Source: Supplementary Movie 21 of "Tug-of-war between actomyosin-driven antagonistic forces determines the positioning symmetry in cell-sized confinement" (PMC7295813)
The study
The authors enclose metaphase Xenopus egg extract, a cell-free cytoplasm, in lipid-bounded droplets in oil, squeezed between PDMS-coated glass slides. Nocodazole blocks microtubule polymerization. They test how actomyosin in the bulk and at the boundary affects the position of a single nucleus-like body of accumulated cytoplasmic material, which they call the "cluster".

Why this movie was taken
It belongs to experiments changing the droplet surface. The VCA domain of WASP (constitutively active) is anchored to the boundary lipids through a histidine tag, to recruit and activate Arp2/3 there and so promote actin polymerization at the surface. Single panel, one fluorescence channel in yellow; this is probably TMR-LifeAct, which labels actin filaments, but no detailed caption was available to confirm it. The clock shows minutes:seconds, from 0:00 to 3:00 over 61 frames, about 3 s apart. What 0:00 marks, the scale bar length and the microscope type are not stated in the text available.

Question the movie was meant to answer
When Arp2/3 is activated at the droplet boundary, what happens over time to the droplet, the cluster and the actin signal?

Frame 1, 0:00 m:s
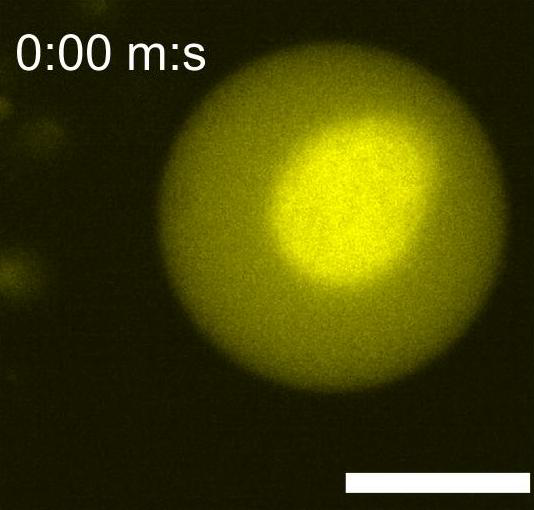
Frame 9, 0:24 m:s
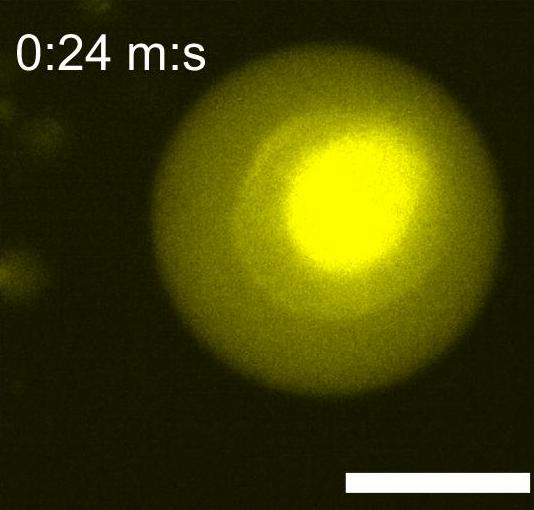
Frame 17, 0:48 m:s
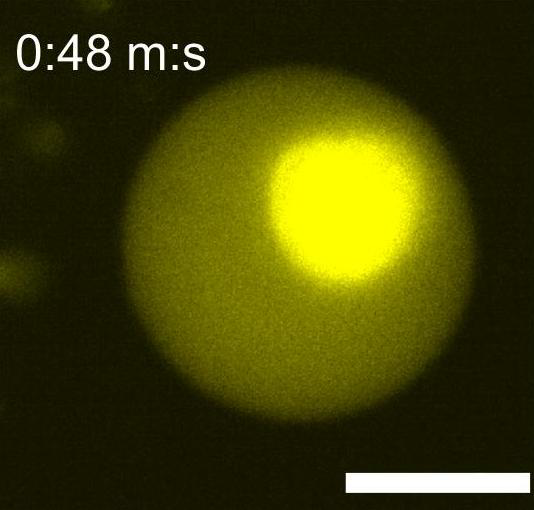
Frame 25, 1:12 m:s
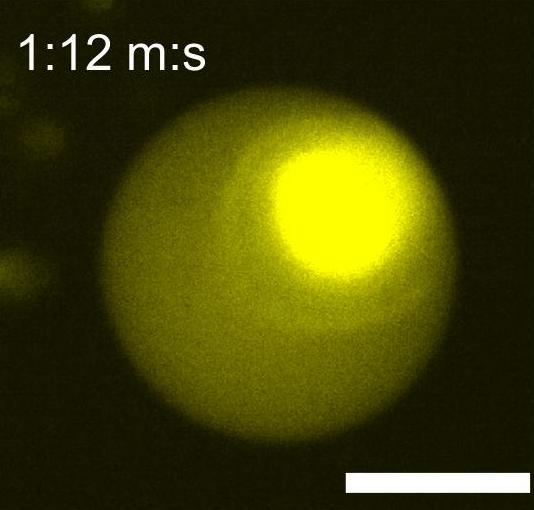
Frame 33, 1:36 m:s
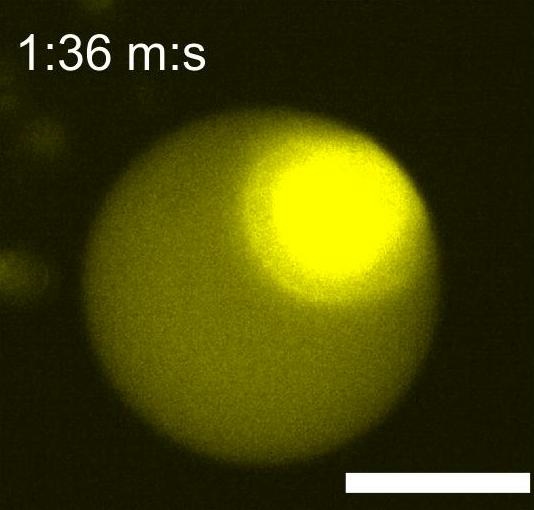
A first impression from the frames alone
The movie appears to catch the switch from a resting to a travelling droplet. Seen: from 0:00 to about 0:09 the droplet outline barely moves, although the dense body is already compacting. As the first new edge launches, the droplet makes a small shift toward the cluster's side, reverses around 0:21, and then travels persistently the other way. No comparable backward kick is obvious at the later launches, which follow only a near pause. Inference: compaction of an interior body alone did not move the droplet. A wave that touches the surface, then slides or detaches, may have broken symmetry and started motility. An external oil flow starting at that moment is the main alternative.

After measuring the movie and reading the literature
A recoil, then the droplet starts to crawl
In one film, a nearly still droplet of frog-egg cytoplasm is nudged about 3 µm backwards, then reverses within one 3-second frame and travels off, just as the inner actin network thins at its future front edge.

This rests on one droplet and one onset. No second VCA movie exists in the paper, and neither attachment nor traction can be tested from one actin channel. What follows is timing; the mechanism is inferred.

The biology is how a contracting cytoplasm becomes a crawling body. Actin nucleation is recruited to the surface, an actin-rich cluster lies inside, and contractile waves leave the boundary and run to the cluster.

The observation holds. For three frames the droplet is nearly still (0.4-0.5 px per 3 s; noise 0.18 px). It then backs up 4.9 px, 2.7 µm, by 0:18, and within one frame switches from -2.2 to +6.3 px/frame, going on to travel 86 µm. The main fixed neighbours move no more than 0.3 px. The kick points 77 deg and the cluster 37 deg, so 'toward the cluster' is approximate.

I tested whether the front is last to let go, measuring fluorescence at fixed depth from the true local edge. The left and lower right clear over frames 6-8 and 6-7. The future front holds until frame 7 and drops at frame 8, the frame of the reversal; the rear does not drop. A network still holding the front, pulling it back and then released, fits this. The kick direction fits less well, about 27 deg from the expected pull.

Counts limit the claim. A reversal occurs at 1 of 3 launches. Slowing precedes 3 of 3, but simple fading of each stroke explains the later two as well. Front clearing matches acceleration clearly in 2 of 3 and weakly in the third, where acceleration begins first.

The first reader's symmetry-breaking idea is not supported: the cluster was already off centre along the future axis at 0:00. The wave set off motion along an existing axis. In this droplet the fluorescent cluster was at d/R 0.05-0.12 when travel began and passed 0.5 only at frames 29-37, for 5 of 5 thresholds. The paper calls above 0.5 'edge'.

Droplets without VCA barely moved in 3 of 3 trackable movies, and the boundaries of two more are straight in Supplementary Fig. 9. Chamber height also differed in those movies, so this is a weak control.

The paper states that symmetry breaking initiated migration in this movie, and Supplementary Fig. 10 gives only periods. A later review describes migration opposite to waves, with bead evidence for coupling; boundary attachment pulling an aggregate aside is also known. The PNAS 2022 migration study could not be opened. What may be new is the kick and its timing.

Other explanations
1. Oil flow. For: outside blobs may be stuck to glass, no beads. Against: speed changes follow wave launches. About 0.07. Stage motion is excluded by the neighbours and by a cluster that moves about 1 px in frames 3-9.
2. Depinning of a stuck droplet by the first strong pull. For: abrupt start, one kick only. Against: it moved 2.7 µm backwards before release. About 0.3 as a contributor.
3. Internal rearrangement with no traction. For: at first the outline slides over a cluster nearly still in the laboratory frame. Against: later the cluster travels too. About 0.1 for the whole travel; about 0.3 for the small kick, where it is not excluded.
4. Later slowing is only the fading of each stroke, not pull-back. Not excluded; about 0.5.
5. Tracking artefact. Excluded: independent edges agree and the shift is far above step noise.

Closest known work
Nearest opened: PMC13639344 (review, Miyazaki). Same: edge position gives one-way waves, droplets migrate opposite to them, speed correlates with wave speed, beads follow the waves only with membrane coupling, and His-WASP with Ni-NTA lipids restores migration. Left as new: the backward kick, and front clearing in the frame of the reversal.
PMC7173961 (eLife 2020; passages opened). Same: transient attachments to the boundary pull the contraction centre to one side. Differs: it concerns aggregate position; the passages I read do not report droplet travel.
PMC7295813 (source, passages opened): states migration without onset detail.
PMC9335187 (PNAS 2022; could not be opened): the dedicated migration study; it may already show the onset.

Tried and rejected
The circle-based rim measure could be biased by the deformed outline at frame 7, so it was replaced by the edge-based one, which agrees. Gradient edge detection was too noisy for shape at waves 2 and 3. Movie 13 outline tracking failed. Two neighbour strips drifted and are not used. Cluster centroid jumps at wave merging (about frames 10-12 and 29-32) are not real steps. Whether an earlier wave preceded 0:00 cannot be told. A pull-back hidden in the later slowing could not be separated from fading strokes.

